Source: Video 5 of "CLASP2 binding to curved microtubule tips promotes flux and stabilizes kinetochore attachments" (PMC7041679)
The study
The authors deplete the microtubule-associated proteins CLASP1 and CLASP2 from human U2OS cells by RNAi, add back RNAi-resistant normal or mutant CLASP2, and test which parts of the protein matter in mitosis.

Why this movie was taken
It is one of a series of live recordings, one per CLASP2 version. This cell was treated with CLASP1 and CLASP2 RNAi and expresses the mRFP-CLASP2γ mutant 2ea-IP12, altered in the TOG2 domain (tubulin binding) and in both SxIP motifs (EB protein binding). Left panel, merge: H2B-GFP (chromosomes) green, mRFP-CLASP2γ mutant red, microtubules magenta (20 nM SiR-tubulin). Right panel: H2B-GFP alone in white. The cells also carry photoactivatable GFP–α-tubulin, used in other experiments. Spinning-disk confocal, 60× objective, 11 planes 1 µm apart every 2 min; how planes were combined is not stated. Printed clock in hours:minutes, 00:00 to 01:04. No scale bar is given.

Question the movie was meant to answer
How does a cell with this CLASP2 mutant go through mitosis, how do its chromosomes behave, and with what timing?

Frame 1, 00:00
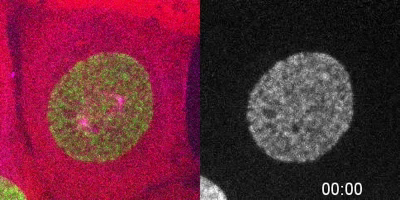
This human U2OS cell is preparing for mitosis, when it must condense its chromosomes, dismantle its nuclear envelope and build a microtubule spindle that attaches to each sister kinetochore. CLASPs normally act at microtubule plus ends, including those at kinetochores, where they suppress catastrophe and keep microtubules growing. In purified systems CLASP2 needs TOG2 to suppress catastrophe and its SxIP motifs to accumulate at tips with EB3 [PMC6035287]. At kinetochores this activity helps attached microtubules grow, feeds poleward flux and stabilises attachments. Here endogenous CLASP1 and CLASP2 are targeted by RNAi, so the cell should depend largely on a CLASP2γ impaired in both functions. The test is whether that protein can support chromosome alignment, timely checkpoint satisfaction and anaphase.

The cell now looks to be in late G2 or early prophase. H2B-GFP fills a smooth, sharply bounded nucleus in a fine, mottled texture, with no separate chromosomes, so condensation has at most just begun. The mutant is diffuse in the cytoplasm and weaker over the nucleus, consistent with an intact envelope. Two microtubule-rich foci lie over the nucleus, a little less than a nuclear radius apart; these are probably duplicated centrosomes that have begun to separate, which favours imminent mitotic entry over ordinary interphase. The mutant shows no clear plus-end comets, but neither does normal CLASP2 in the same kind of recording, so this view cannot test the loss of EB binding.

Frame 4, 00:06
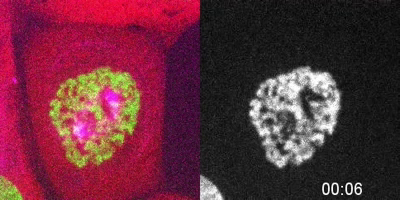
The cell enters mitosis and reaches early prometaphase. Little changes in the first two minutes. By 00:04 H2B-GFP resolves into distinct threads, presumably as Cdk1 activity and condensins compact the chromatin. Mutant CLASP2γ signal now appears between the chromosomes where it had been weak, so the nuclear envelope has probably become permeable between 00:02 and 00:04. By 00:06 the smooth nuclear outline is gone and the chromosomes form a smaller, scalloped cluster.

The two foci grow into large SiR-tubulin-rich asters, supporting the earlier centrosome reading, while cytoplasmic microtubule signal fades. Chromatin-poor pockets around the asters suggest that microtubules, now with access to the chromosomes, are pushing them aside as spindle assembly begins. The asters stay about as far apart as before. The cell edge also draws in, consistent with mitotic rounding.

Entry and aster growth therefore proceed with this mutant; whether kinetochore attachments work is still untested.

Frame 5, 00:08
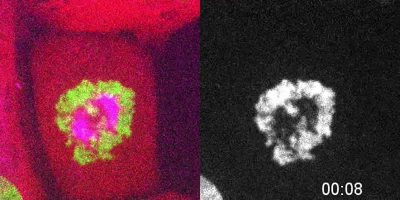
The spindle microtubules take over the centre of the chromosome mass, and the chromosomes rearrange into a ring around them. Within two minutes the scattered pockets in the H2B-GFP signal merge into one large cleared region filled by the two expanded SiR-tubulin asters, with only short chromatin fingers left between them. Growing microtubules and chromokinesins on chromosome arms probably push the arms outward. In other human cells a similar prometaphase ring brings kinetochores to the spindle surface, where lateral attachments form first.

The chromosome mass also becomes more compact, perhaps through early poleward pulling by dynein or contraction of actomyosin around it. The asters are no further apart and may be slightly closer, so the young spindle is short in this view, although a tilted axis could also shorten it. CLASP loss is known to shorten spindles, but it is too early to call that here. The cell keeps rounding. Microtubules can clearly displace chromosomes with this mutant; stable end-on attachment and alignment remain untested.

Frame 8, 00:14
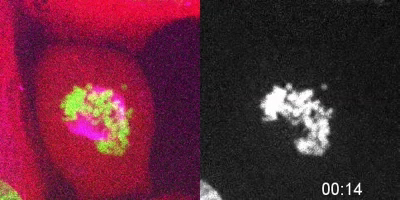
The chromosomes leave the ring and begin congressing, gathering between the two spindle poles. The ring thins and then opens beside one aster by 00:12. By 00:14 most H2B-GFP forms a curved, ragged band across the pole-to-pole axis, with SiR-tubulin-rich half-spindles on both sides. Small chromatin pieces near the opened side at 00:12 are gone from there two minutes later, probably drawn into the main mass. CENP-E, chromokinesins and newly forming end-on attachments could all drive this, although some spindle tilting may also help turn a ring into a band.

Alignment is incomplete: a dense clump fills one end of the band, and an isolated chromatin spot lies beyond the opposite aster, so the checkpoint is probably still active. The poles remain close together and the cell rounds further. Severe CLASP impairment therefore does not block initial congression here, but the images cannot show whether sister kinetochores are bioriented or stably attached.

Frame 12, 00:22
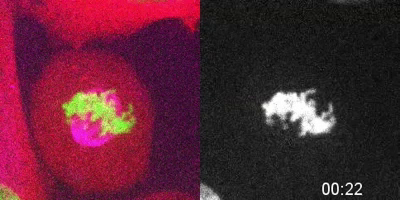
The chromosomes keep congressing but do not settle into a tight metaphase plate. Between 00:14 and 00:18 the curved H2B-GFP band straightens and condenses across the spindle. The clump curling around the larger aster partly breaks up, and most of it is drawn into the band. The isolated spot beyond the opposite aster is gone by 00:16, so it may have joined the mass or left the imaged planes.

From 00:18 thin chromatin rods extend around that opposite aster, and at 00:22 fingers still project on both sides of the band. These are probably chromosome arms, or chromosomes not yet bioriented; their changing shapes suggest that attachments are still forming or turning over. Weak CLASP function could make such attachments less stable. The cell is 18–20 minutes past envelope breakdown. In this series a mock-treated cell has already begun anaphase by about 18 minutes, but a depleted cell rescued with normal CLASP2 has not, so this is not yet outside the rescued cell's pace.

The spindle keeps the length it had at 00:14, with its SiR-tubulin-rich halves close against the chromosomes and one appearing much larger, perhaps through tilt. The cell is now nearly round. No anaphase separation is visible.

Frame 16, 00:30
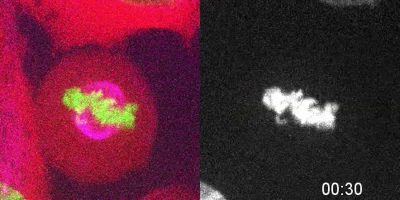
The chromosomes come close to a metaphase plate, but the spindle does not yet hold all of them there. By 00:24 the fingers that stuck out at 00:22 have drawn in and H2B-GFP forms a compact band, so most chromosomes now probably feel pulling from both poles. The band then spreads along the equator. At 00:28 a small chromatin piece sits apart inside one half-spindle, and by 00:30 it lies closer to the plate, almost rejoining it. It could be a chromosome that lost or corrected an attachment, a large oscillation, or a late arrival from another plane. Unstable attachments would fit weak CLASP function, but one piece cannot prove that.

SiR-tubulin now forms two similar rounded caps around the chromosomes, so the earlier asymmetry was probably partly tilt. The plate extends beyond the spindle at both ends, as it also does in mock-treated and normal-CLASP2 cells of this series, so the overhang does not mark a defect. No anaphase is visible 26–28 minutes after envelope breakdown, about when the normal-CLASP2 cell divides its sisters and well after the mock-treated cell does.

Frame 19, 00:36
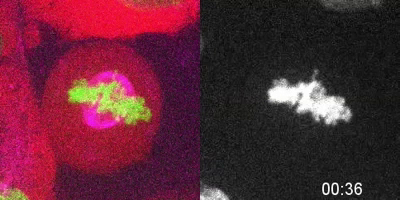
The spindle keeps most chromosomes near its equator in an uneven plate, and the cell waits in late prometaphase or metaphase. The stray chromatin seen at 00:30 becomes a short rod pointing into the half-spindle at 00:32 and is gone from that spot by 00:34, probably drawn into the main mass. A different thin piece, faint at 00:34 and clear at 00:36, then reaches toward the opposite pole. It could be a chromosome arm or a chromosome not yet bioriented. H2B-GFP also stays lumpy, with gaps within the band.

Projections on alternating sides could mean that chromosomes are pulled unevenly, as expected if kinetochore microtubules turn over or grow poorly without full CLASP function. Arms swinging into the imaged planes would look similar, and a cell with normal CLASP2 in this series has an equally ragged plate, with arms projecting, minutes before anaphase; raggedness alone is therefore weak evidence of faulty attachment.

The spindle holds a steady length, about 0.7 of the plate's length. No sisters separate 32–34 minutes after envelope breakdown, by when both the mock-treated and the normal-CLASP2 cell had entered anaphase, so this cell is now slower than either. An active checkpoint is the likely reason, though one cell each cannot establish a delay.

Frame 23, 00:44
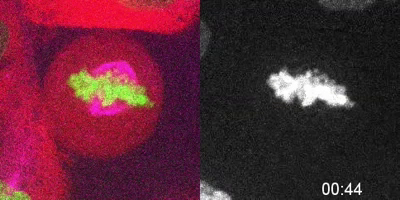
The spindle still holds the chromosomes near its equator without aligning them evenly or starting anaphase. The thin piece that reached toward one pole at 00:36 draws in by 00:38, while the H2B-GFP band breaks into two blocks offset toward opposite poles. They lie mostly side by side along the plate, so this is not sister separation. Groups of chromosomes may be pulled unequally, or a bent plate may be seen obliquely. The offset lessens by 00:42, and by 00:44 the band is more continuous but still ragged, with short projections having come and gone toward the same pole.

The SiR-tubulin caps keep a constant spacing, so the spindle neither lengthens nor collapses: bipolarity survives while plate organisation keeps changing. The cell is now 40–42 minutes past envelope breakdown, more than twice the time the mock-treated cell of this series took to reach anaphase and over 10 minutes longer than the normal-CLASP2 cell. A cell depleted of both CLASPs without rescue took longer still, about an hour. Persistent checkpoint signalling from immature or unstable attachments is a likely cause, as expected when CLASP function is poor, but neither kinetochores nor checkpoint proteins are labelled here.

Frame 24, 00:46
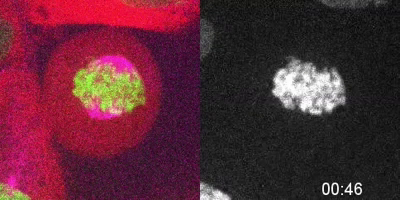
The cell has very probably just begun anaphase, releasing its sister chromatids from a ragged plate. In two minutes the H2B-GFP band turns into a broad, granular mass that spreads toward both poles and shortens along the equator, with small gaps between clumps. Mock-treated and CLASP-depleted cells of this series pass through the same granular stage one frame before their sisters stand apart. The SiR-tubulin caps stay at opposite ends of this mass and sit slightly further apart. Simple spindle tilt would usually bring the poles closer in this view, so it explains the change less well.

If this is anaphase, checkpoint signalling has been satisfied, and APC/C-driven separase activation has cut cohesin, letting shortening kinetochore fibres pull the sisters apart. No clear gap divides two sister sets yet, so separation into two masses is the test. Anaphase would then start 40–44 minutes after envelope breakdown, against about 14–18 in the mock-treated cell, 26–30 with normal CLASP2 and about an hour with both CLASPs depleted. This cell is thus clearly slower than the two controls and faster than the depleted cell, but single cells cannot show that the mutant sets that order.

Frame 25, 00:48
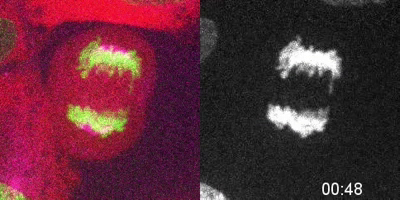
The cell is in anaphase, which settles the question left at 00:46: H2B-GFP now forms two separate sister sets with a wide, nearly chromatin-free space between them. Their rapid separation implies that most cohesin has been cleaved. Arms trail toward the equator, as expected when kinetochores lead.

The SiR-tubulin-rich poles are clearly further apart than two minutes ago and lie close against the chromosomes. Spindle elongation (anaphase B) therefore accompanies chromosome movement to the poles (anaphase A), probably through antiparallel sliding between the sets and cortical dynein pulling from outside. The cell also narrows at its equator-side flanks and begins to elongate. CLASPs normally gather at the anaphase midzone, and no obvious enrichment of the mutant is visible there. Normal CLASP2 shows none at this stage in the same kind of recording either, so the absence says nothing about the mutant.

One thin chromatin strand trails from the edge of one set without visibly reaching the other. It may be a long arm, a lagging chromatid or part of a bridge. Segregation is thus largely successful, with onset 40–44 minutes after envelope breakdown.

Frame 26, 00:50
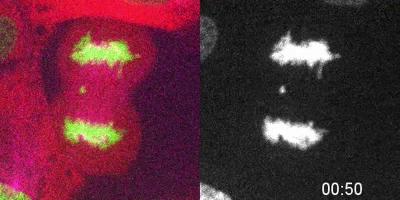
The cell moves into late anaphase and begins cytokinesis, but one piece of chromatin is left behind. The sister sets are about a third further apart than at 00:48 and more compact, and the cortex now pinches in on both sides between them. Midzone signals such as centralspindlin and Ect2 probably activate RhoA there, driving actomyosin contraction. SiR-tubulin signal rises between the sets while the polar caps fade, consistent with microtubules building a central spindle even with this mutant.

The thin strand moves with its own set and ends freely, so it is probably a trailing arm rather than a bridge. A separate H2B-GFP spot, not distinguishable at 00:48, now lies near the midzone toward one side. It could be a lagging chromatid or a fragment, previously hidden in a set or outside the imaged planes. A merotelic attachment, pulled toward both poles and missed by the checkpoint, could explain it. Weak CLASP function may contribute, but U2OS cells also missegregate spontaneously.

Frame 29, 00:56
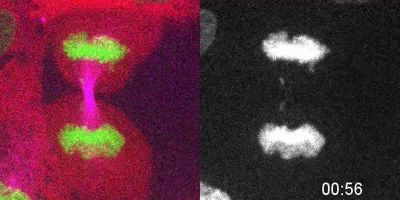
The cell completes most of its furrow ingression and enters telophase, while the chromatin left behind is drawn out along the central spindle. The furrow closes fast: by 00:52 the broad waist is a narrow neck, and it changes little afterwards. The contracting actomyosin ring probably gathers the midzone microtubules into the dense SiR-tubulin bundle now running through the neck. Bundling therefore does not visibly fail with this mutant, though bright tubulin would hide any mutant enrichment there.

The compact H2B-GFP spot is lost as a spot, and by 00:52 a faint strand lies along the bundle, probably the same chromatin swept inward. From 00:54 it appears as two pieces, one on each side of the neck. A merotelic chromatid or a bridge under tension would fit better than an inert fragment. It may have broken, but in other animal cells most anaphase bridges do not break [PMC4718638], so a thread too thin to detect may still connect the pieces.

The sister sets move only slightly further apart and become smoother and rounder, with the trailing arm shortening. By 00:56 the mutant CLASP2γ is clearly weaker over the chromosome masses than in the cytoplasm, which it was not in metaphase. Nuclear envelopes are therefore probably closing around them and shutting the protein out again.

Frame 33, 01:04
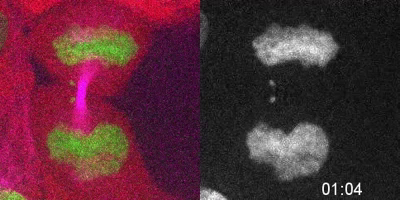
The daughter cells rebuild their nuclei and remodel the link between them, but the stray chromatin is still left out. Both H2B-GFP masses swell and dim steadily as chromosomes decondense, probably with Cdk1 targets dephosphorylated. The mutant is increasingly excluded from them, approaching the contrast seen before envelope breakdown, so the new envelopes probably work as barriers again. A neighbouring nucleus stays bright, so bleaching explains little of the dimming. The trailing arm is absorbed by 01:04. The nuclei remain lobed, one deeply notched where it faces the microtubule bundle.

The SiR-tubulin bundle shortens and curves as it matures toward a midbody, while the daughters begin to respread. Abscission is not visible; in human cells it usually comes much later.

The two stray pieces round up and approach each other beside the bundle, closing about a third of their gap since 00:56 while the two nuclei move further apart, so neither nucleus is carrying its piece along. A connecting thread that shortens as spindle fibres disassemble would do this; in other cells persistent bridges can pull their kinetochores back from the daughter nuclei this way [PMC4718638]. Being swept toward the neck is an alternative. The pieces may form micronuclei.

This cell thus completes segregation and furrowing with one visible error and anaphase 40–44 minutes after envelope breakdown. That is slower than single mock-treated (about 14–18) and normal-CLASP2 (26–30) cells, but attributing error or timing to the mutant needs many cells.

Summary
To divide, this cell must attach sister kinetochores to opposite spindle poles, silence the checkpoint and then cleave cohesin. CLASPs normally help by stabilising and growing kinetochore microtubules. The nuclear envelope became permeable between 00:02 and 00:04, when the mutant CLASP2γ entered the nuclear space, as chromosomes condensed and two asters grew. By 00:08 the asters had displaced the chromosomes into a ring, and by 00:14 most chromosomes were gathering between the poles. A compact band formed by 00:24. Until 00:44 a bipolar spindle of steady length kept the chromosomes near its equator in a ragged plate, with chromatin pieces projecting and drawing back in. Anaphase began by 00:46 and was unmistakable at 00:48, with two sister sets and separating poles. The furrow started at 00:50 and was narrow by 00:52, enclosing a microtubule bundle. By 00:56 the mutant was being excluded from the chromosome masses again, so envelopes were probably re-forming. By 01:04 the daughters were decondensing their chromosomes and respreading, still linked by the bundle, with two small chromatin pieces left beside it. Abscission was not seen.

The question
The movie answers the descriptive question clearly for this cell. With the mutant, it builds a bipolar spindle, congresses most chromosomes, enters anaphase and furrows. Segregation is nearly complete but leaves stray chromatin (00:50–01:04). From envelope breakdown (00:02–00:04) to anaphase onset (00:44–00:46) takes 40–44 minutes. In the same series a mock-treated cell takes about 14–18 minutes, a depleted cell with normal CLASP2 26–30, and a cell depleted of both CLASPs about an hour. This cell therefore falls between rescue and depletion, as partial CLASP2 function would predict.

What the mutation causes is answered only partly. One cell per condition cannot establish a delay or a partial rescue, nor separate the TOG2 from the EB-binding change. Kinetochore attachments, microtubule turnover, flux and residual endogenous CLASP are not visible.

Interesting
1. Two stray chromatin pieces flank the neck at 00:54, then nearly halve their separation by 01:04 while the nuclei move apart. An unbroken bridge shortening as spindle fibres disassemble would fit, since most anaphase bridges in other animal cells do not break and can pull their kinetochores back from the nuclei [PMC4718638]; two halves of a merotelic chromatid swept toward the neck are possible. The movement is clear, its cause uncertain. Imaging a centromere marker and the bridge proteins PICH and BAF, with longer filming for micronuclei, would distinguish these.

2. The cell's plate looks much like the controls' in outline, yet it waits about 22 minutes from a compact band (00:24) to anaphase; the mock-treated cell waits about 8. The normal-CLASP2 plate is equally ragged, so uneven outline alone does not explain the wait. A few faulty or unstable attachments inside the plate may keep the checkpoint on. I am fairly sure of the timing in these cells, not its basis. Mad1 or Mad2 with a kinetochore marker would test this.

3. The metaphase spindle is only slightly short, if at all: about 0.7 of the plate's length, against roughly 0.75 in mock-treated and normal-CLASP2 cells. U2OS cells depleted of both CLASPs had clearly shorter spindles after release from a monopolar arrest [PMC4265759]. The mutant, or leftover CLASP, may therefore support much of spindle length. Confidence is low because there is no scale bar and tilt affects length; 3D pole tracking across the CLASP2 versions would test it.

